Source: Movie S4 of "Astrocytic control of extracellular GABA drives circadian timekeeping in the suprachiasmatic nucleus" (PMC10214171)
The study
The authors image cultured slices of the suprachiasmatic nucleus (SCN), the brain's main circadian clock, from mouse pups, to examine extracellular GABA, its uptake, and the roles of neurons and astrocytes.

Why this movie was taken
It is the vehicle control for an experiment that switches on the clock protein CRY1 in astrocytes only. The slice lacks CRY1 and CRY2. It carries a CRY1::mRuby3 construct that can be translated only in cells with added tRNA-synthetase machinery (targeted to astrocytes by the GFAP promoter) and when the amino acid AlkK is supplied. Here vehicle, without AlkK, was added immediately before recording. Left: PER2::LUC bioluminescence, reporting the molecular clock protein PER2. Right: the same slice, iGABASnFR fluorescence, a membrane-targeted sensor of extracellular GABA expressed from the neuronal synapsin promoter. Both are greyscale. There are 189 frames; no clock or scale bar is visible in the supplied frames, and the frame interval is not given in the text available.

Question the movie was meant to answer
Without AlkK, how do the PER2::LUC and extracellular GABA signals behave over time, if they change at all?

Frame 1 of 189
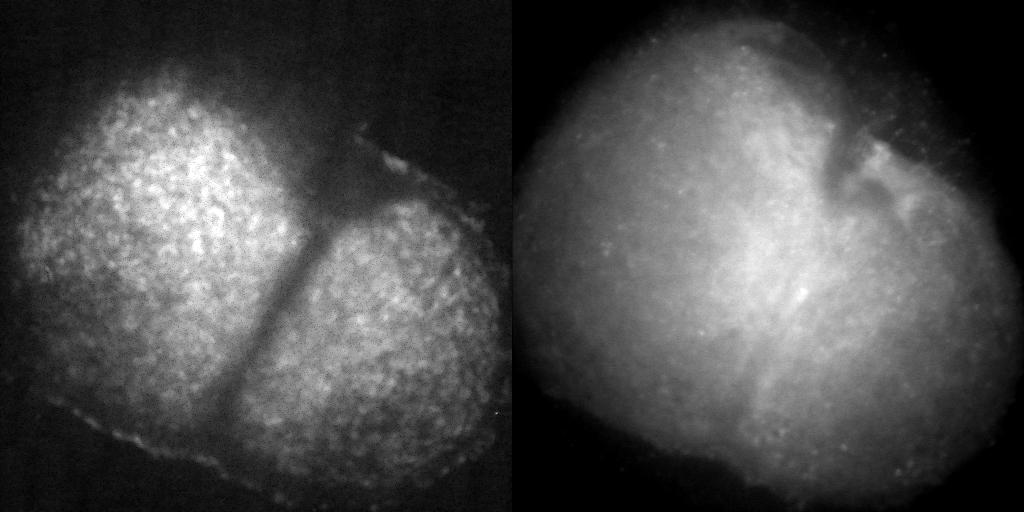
The SCN is a paired nucleus whose neurons, nearly all GABAergic, and astrocytes form one circadian network. In a normal cell, CLOCK and BMAL1 drive Per and Cry, and the PER and CRY proteins return to repress them about once a day. Extracellular GABA reflects release balanced against uptake, and in other SCN work astrocytes help set that balance (PMC7616557). This slice lacks CRY1 and CRY2, so the loop is missing its main repressors. With vehicle instead of AlkK, translation should end at the recoded stop codon, so astrocytes should make no full-length CRY1. The control is needed because cultured SCN from newborn CRY-deficient mice can keep a coherent PER2 rhythm in some hands (PMC8479135).

Even so, the cells are making PER2: PER2::LUC glows from many cell-sized spots across both nuclei, more strongly in one. Per2 does not need CRY to be expressed; without AlkK, comparable slices glow strongly because CRY repression is absent (PMC6310849). The spots vary in brightness, but one frame cannot say whether those cells differ in phase or simply in expression level. Few cells report PER2 along the midline, whereas iGABASnFR continues across most of it and is strongest nearby, probably because neuronal membranes fill the tissue between cell bodies. That gradient mixes GABA with sensor expression and tissue thickness, so only change over time will be informative.

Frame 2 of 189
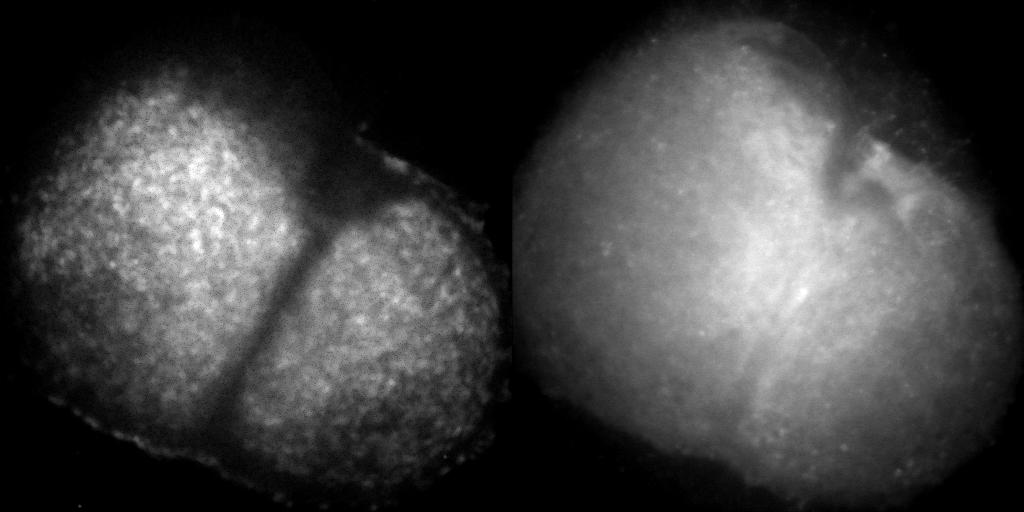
Neither the clock-protein signal nor extracellular GABA has clearly changed. The same PER2-reporting cells remain bright in the same places, and the more strongly reporting nucleus still leads, so PER2 levels look steady across one frame interval. The PER2::LUC view does darken, but it does so in the empty area outside the slice as well, so this is mostly a drop in background light, perhaps settling after the medium was handled, and not evidence that cells are losing PER2.

iGABASnFR keeps its level and its gradient toward the midline, so adding vehicle has not been followed by any visible jump in GABA release or fall in uptake at this point. One step is too short to test for a daily rhythm. It does show that later PER2 changes must be judged against the off-tissue background, and that a real one should alter cells relative to it.

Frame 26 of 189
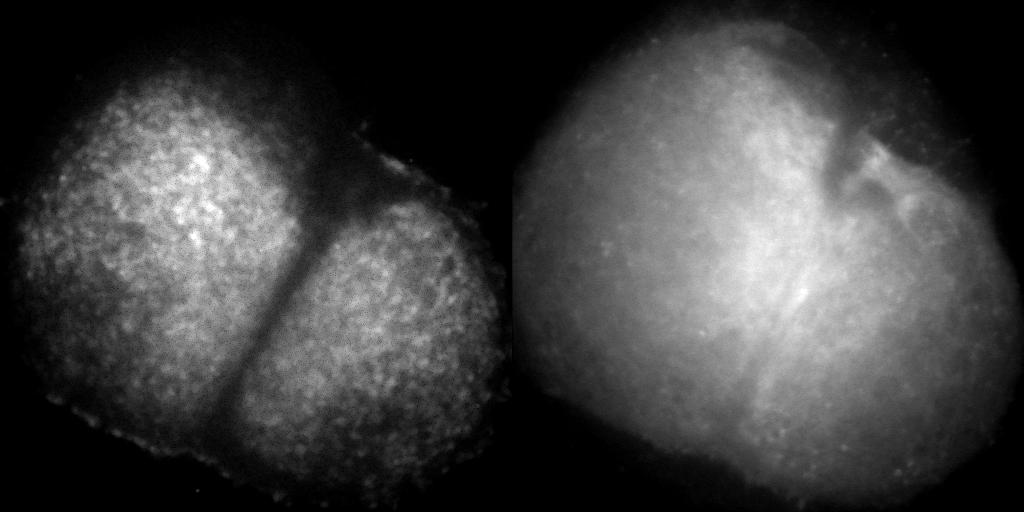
Both nuclei together raise their PER2::LUC output by about 3% up to frame 9, then lose 7 to 8% by frame 26. This shared swing is small and may be settling of the reporter after the medium was handled, although a weak common change in PER2 cannot be excluded. On top of it, individual cells change their PER2 levels out of step. In the brighter nucleus, a small ring-shaped patch near its centre holds its PER2::LUC signal at first, then loses its outline by about frame 18, while a patch nearer the dorsal or ventral edge strengthens progressively and is among the brightest by frame 26. Such opposite trends in neighbours argue against a background shift, although slight focus change could contribute.

Probably PER2 synthesis and degradation still fluctuate within each cell, but without CRY the repressive loop cannot time them tightly. In other work, CRY-null slices lack a collective rhythm although single cells can still cycle (PMC4159586).

Extracellular GABA keeps its midline-centred pattern, with iGABASnFR up by about 1%. Frames are probably 30 minutes apart, because wild-type slices in companion movies cycle every 47 to 48 frames, so only about half a day has passed.

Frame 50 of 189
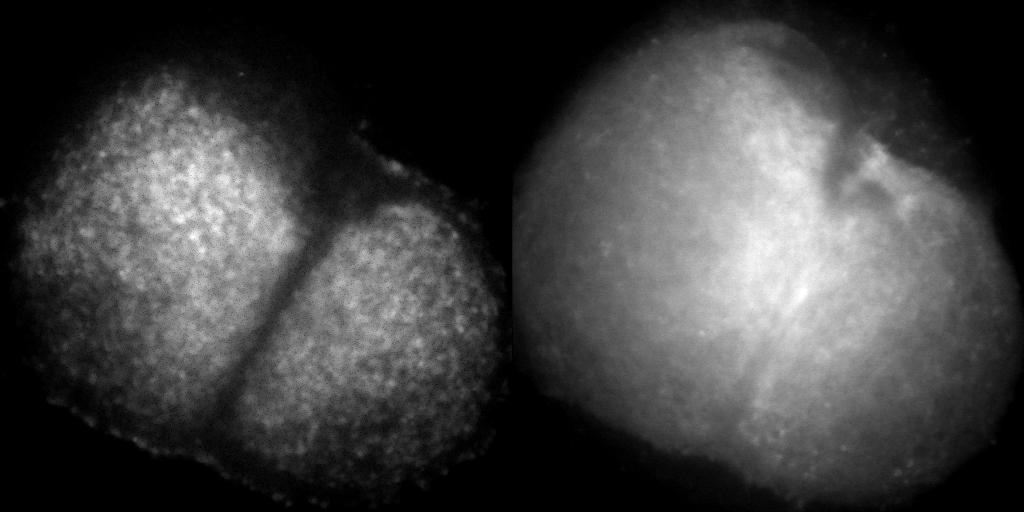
Individual cells, or small groups of them, keep gaining and losing PER2 on their own schedules, while both nuclei together lose only 2 to 3% of their PER2::LUC signal. In the brighter nucleus, the patch that had strengthened by frame 26 stays bright to about frame 34, then fades into its surroundings by about frame 46. A neighbouring group closer to the centre stands out around frames 34 to 38 before fading too, while another spot nearby dims but stays visible. Such slow, staggered changes are well above frame-to-frame noise, and the tissue shifts by less than a pixel. They fit PER2 turnover that cells do not time together, with no spatial wave of the kind seen in intact SCN.

The neuronal sensor brightens by 2 to 3% over the interval, alike near and far from the midline and on both sides, so its gradient is unchanged. Such an even rise is more likely continuing sensor expression or a small optical change than a local gain of GABA; in related slice work, virally delivered reporters keep accumulating for days (PMC9295834). At about 30 minutes per frame, half a day has passed since frame 26 and one full day since the start, long enough for a strong shared rhythm to have shown.

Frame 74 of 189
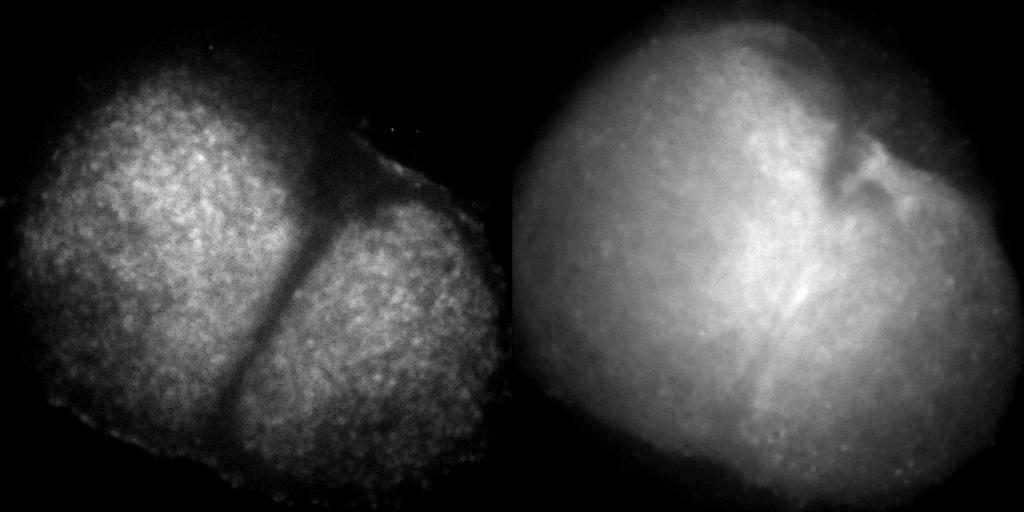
PER2 levels still drift cell by cell, while the nuclei as wholes hold a plateau to about frame 64 and then slip, ending about 4 to 5% lower at frame 74. Near the centre of the brighter nucleus, a small patch stands out most around frames 54 to 62, then weakens by frame 74. The patch nearer the dorsal or ventral edge that shone at frame 26 and had faded by frame 50 brightens again, and is among the brightest from frame 70 to 74. At the midline-facing edge of the other nucleus, a single cell-sized spot emerges by about frame 62 and is strong at frames 70 to 74.

The returning patch peaks some 46 to 48 frames after its first peak, which at about 30 minutes per frame is roughly a day. It may be a cell still cycling weakly without CRY, but one repeat could equally be chance fluctuation.

The neuronal sensor is flat and keeps its midline-centred pattern, consistent with pooled GABA release and uptake staying close to balance. About a day and a half is now covered with no large shared daily swing in either signal.

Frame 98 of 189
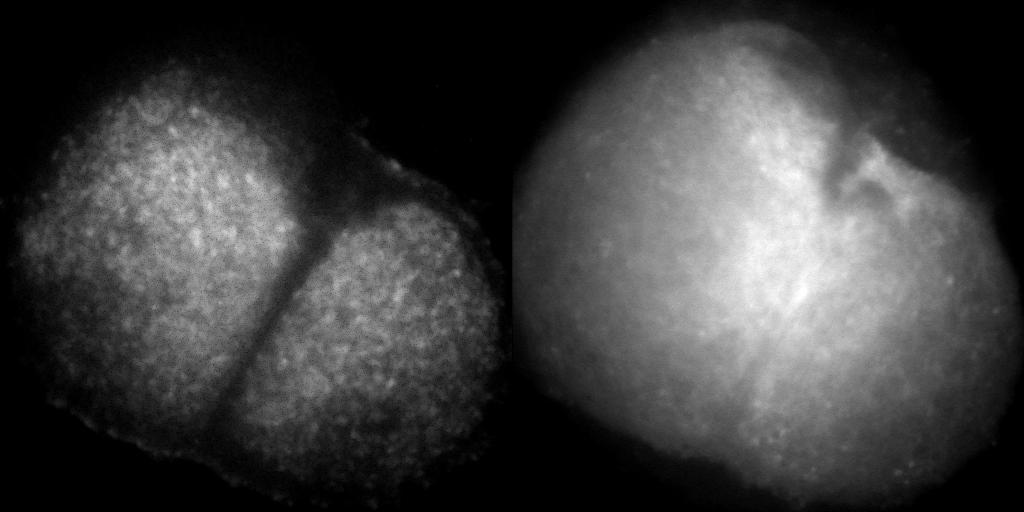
Both nuclei lose 7 to 8% of their PER2::LUC signal over this interval, together and without recovery, so the pooled signal is running down and not cycling. Waning luciferase output or substrate could cause this as readily as falling PER2. Within the decline, cells keep their own timing. In the brighter nucleus, the spot that was among the brightest at frame 74 fades into its surroundings by about frame 82, and a spot closer to the midline strengthens, stands out most around frames 90 to 95, and is weaker at frame 98. At the midline-facing edge of the other nucleus, the bright spot of frame 74 has faded by frames 86 to 90. Deeper in that nucleus, a small patch stays relatively bright from about frame 78 onward. These differing time courses fit PER2 turnover that is not timed in common, with no wave crossing the tissue.

The neuronal sensor ends about 1.4% higher. Much of that is a step at frame 90 which the PER2::LUC view shares, and a thin streak along the midline softens at the same point, so a slight focus change is more likely than a GABA event. After about two days, neither signal shows a strong shared rhythm, as expected if astrocytes remain without functional CRY1.

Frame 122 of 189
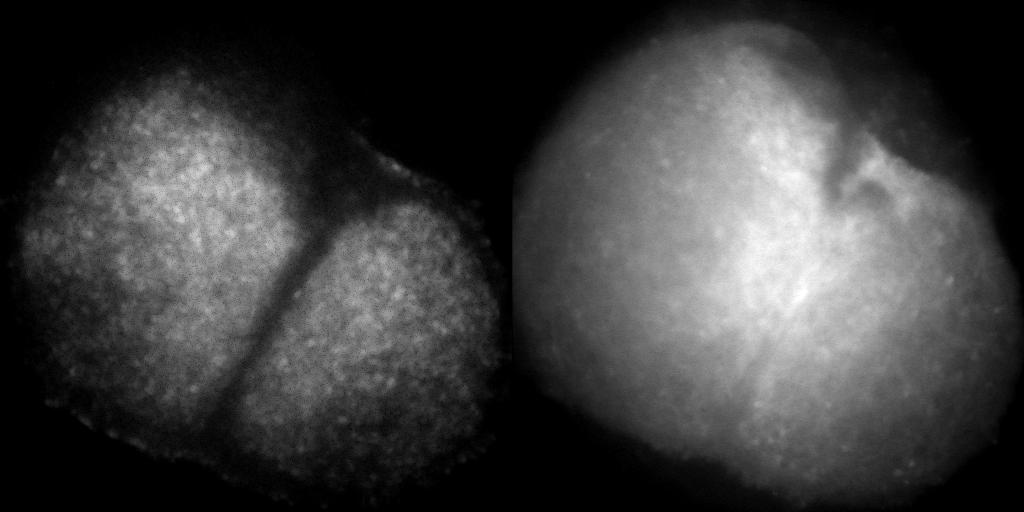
The decline in PER2::LUC pauses: signal in the core of both nuclei is within 1% of its frame 98 level, while the margins lose 3 to 4%. A shallow hump of about 2% peaks in the brighter nucleus around frames 111 to 118, while the other nucleus is still climbing relative to its trend, so even these faint undulations are not in step. Cells still change PER2 locally. In the brighter nucleus, the spot toward the midline that was weakening at frame 98 merges into its surroundings, while a small group farther from the midline becomes prominent around frames 110 to 118 and is less distinct at frame 122. At the midline-facing edge of the other nucleus, the spot that had faded by frame 90 is visible again by about frame 106 and persists, roughly 40 frames after it last shone. That is about 20 hours at 30 minutes per frame, which could be a weak cycle in one cell or two unrelated bursts. Spots also lose some crispness after about frame 102, so a slight focus change may account for part of the fading.

Extracellular GABA keeps its level to within 1% and its midline-centred gradient, so pooled release and uptake probably remain balanced. About two and a half days without a large shared swing strengthens the case against a strong daily rhythm in either signal.

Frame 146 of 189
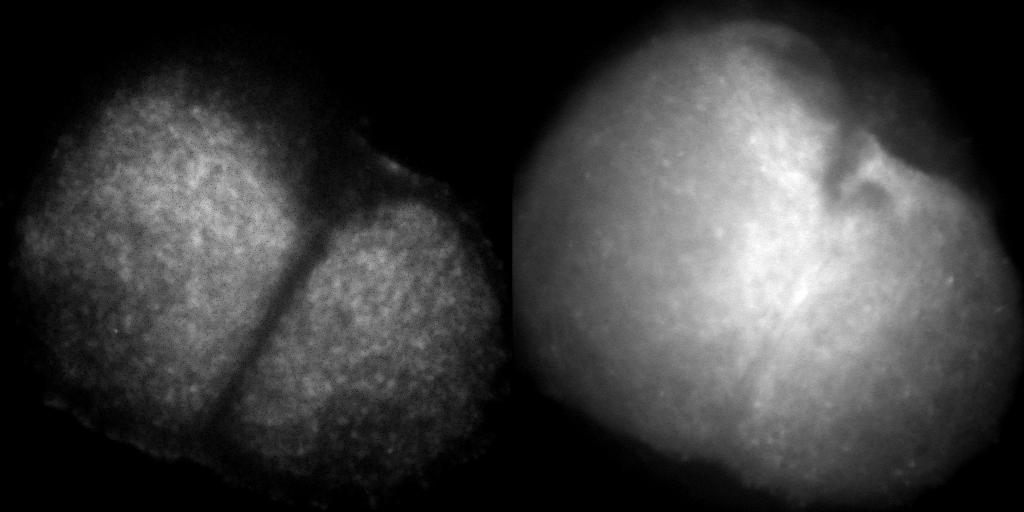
PER2::LUC falls again, by 7 to 9% in both nuclei, so the pooled signal resumes its one-way decline after a pause. The shared timing suggests waning reporter output or a slow loss of PER2 common to the tissue; the movie cannot separate them. Cells still differ from their neighbours, but the differences are harder to follow. In the brighter nucleus, a small spot toward the midline stands out most around frames 134 to 138, then weakens by frame 146. The spot at the midline-facing edge of the other nucleus, visible again since about frame 106, is faint by frame 138 and gone by frame 142. No PER2 wave crosses the tissue. Many other spots are less distinct than before frame 100, so drifting focus could explain part of this loss of contrast; it need not mean that cells have become more alike.

The neuronal sensor rises by a little over 1% evenly, keeping its gradient, while its fine midline streaks soften slightly. Continuing sensor accumulation and a slow focus change would explain this without any change in GABA. About three days in, neither signal has shown a strong daily swing, as expected with no CRY1 to time neurons or astrocytes.

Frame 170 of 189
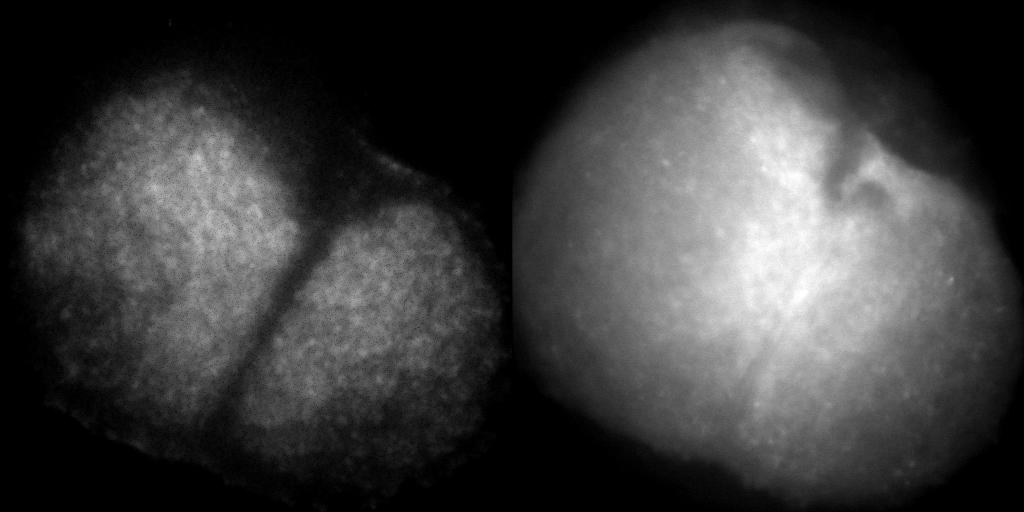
PER2::LUC pauses in its decline: the cores of both nuclei hold to within 1%, while signal toward the outer margins weakens by about 1 to 4%. Marginal loss is slow and one-way, perhaps from declining reporter output or tissue thinning at the edge. PER2 still changes locally without a common rhythm. In the dimmer nucleus, a small PER2-poor patch near the midline, some 15 to 18% below its surroundings, stays distinct to about frame 158, then fills in between about frames 160 and 170 until it is hard to find. Spots blur somewhat over the same interval, but overall cell contrast drops by less than a tenth, too little to erase the patch. Cells there have therefore probably accumulated PER2 relative to their neighbours over about five hours.

Extracellular GABA keeps its level to within 1% and its midline-centred gradient, so the pooled balance of release and uptake does not visibly follow these local changes. At about 30 minutes per frame, three and a half days have passed with no large shared daily swing, and no sign of a strong rhythm emerging late under vehicle.

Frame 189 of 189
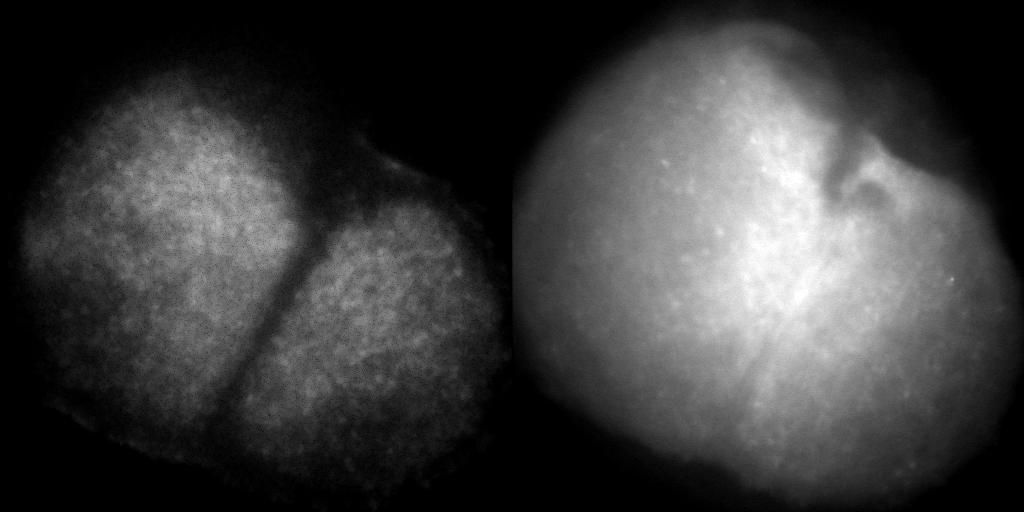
The SCN cells end the recording still making PER2 without a strong common rhythm. PER2::LUC slips by another 4 to 6% in both nuclei, mostly after about frame 178. The loss is broad: in the brighter nucleus, the half near the midline notch and the half away from it dim almost equally, so this is a general decline and not a regional shift or a travelling wave. Cells may be making less PER2, or luciferase output may be waning; spots also stay blurred, so single cells are hard to follow. By the last frame, PER2::LUC is roughly 30% below its early peak.

The neuronal sensor rises by about 1.4%, most of it in a step over the last two frames that lifts the whole slice at once, so a focus or illumination change is likelier than a burst of GABA. Its midline-centred gradient is unchanged, so nothing points to a local shift in release or uptake. Under vehicle, then, neither signal shows a strong shared daily rhythm over nearly four days, as expected if astrocytes lack functional CRY1. Faint undulations of about 2% in PER2::LUC remain, and only comparison with AlkK can show what astrocytic CRY1 adds.

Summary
In an intact SCN, CRY and PER repress their own transcription daily, and coupling aligns the cells. This slice lacks CRY1 and CRY2, and without AlkK its astrocytes should make no full-length CRY1. Cells nevertheless made PER2 throughout. Small groups brightened and faded out of step over hours, without a travelling wave; some returned after roughly a day, but irregularly. PER2::LUC rose about 3% to frame 9, then declined by roughly 30% in both nuclei, in stages with pauses around frames 50–64, 98–118 and 146–170. Its cell-sized texture blurred, mostly after frame 102. The darkening at frame 2 was background. Meanwhile iGABASnFR brightened by about 9–10%, keeping its midline-centred gradient. Wild-type slices in companion movies also show falling PER2::LUC peaks and a rising sensor baseline, so waning luciferase output or substrate and sensor accumulation are likely causes; these drifts do not establish falling PER2 or rising GABA. Probably synthesis, breakdown, release and uptake continued without a strong common daily timing signal.

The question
Without AlkK, neither signal shows a strong repeated, tissue-wide rise and fall. Wild-type slices in companion movies cycle every 47–48 frames, so frames are probably 30 minutes apart and this recording spans nearly four days, long enough for three to four cycles. In the AlkK companion movie, PER2::LUC swings by about ±30% and iGABASnFR by about ±2.5%, every 56–58 frames (about 28 hours). Here, once the drift is removed, PER2::LUC undulates by only about ±2%, with crests near frames 9, 64 and 111 in one nucleus but 9, 67 and 128 in the other. The sensor varies by under ±1%, largely in abrupt steps shared by the whole slice and partly seen in PER2::LUC, which suggests focus or illumination. The movie therefore answers the question well for a strong rhythm: vehicle alone did not start one. It does not exclude a very weak rhythm, since the pooled undulation is somewhat more regular than simple noise would suggest. One slice of each kind is shown, and iGABASnFR brightness is not calibrated GABA.

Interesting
1. Small PER2-reporting groups fluctuate out of step, by about 4–5% on average and 10–20% in the clearest spots. One patch peaks near frames 25 and 72; a midline-edge spot shines near frames 72 and 113. As a population, however, the spots show hardly more periodicity than correlated noise. This could be stochastic expression or weak, poorly coupled oscillators; in other work, single CRY-null cells can still cycle (PMC4159586). I am fairly sure the changes are real, because they far exceed frame noise. Longer single-cell traces with neuronal or astrocytic labels would test this.

2. iGABASnFR rises as PER2::LUC falls. Extracellular GABA might be accumulating, but continuing viral sensor expression, noted for reporters in related slices (PMC9295834), is more likely. In the AlkK slice the sensor baseline drifts down instead. Whether astrocytic CRY1 lowers mean GABA, as greater uptake would, or the slices simply differ needs replicates, a GABA-insensitive sensor and saturating GABA calibration.

3. A PER2-reporting rim along the slice edge, evident in frames 1 and 26, is faint by frame 189. Much of this follows the general decline, exaggerated in dim regions by background subtraction, but edge cells may also be losing reporter expression, dying or moving. I am sure of the fading but unsure of its cause and of cell identity. Viability dyes, glial and meningeal markers, and focal stacks would test this.

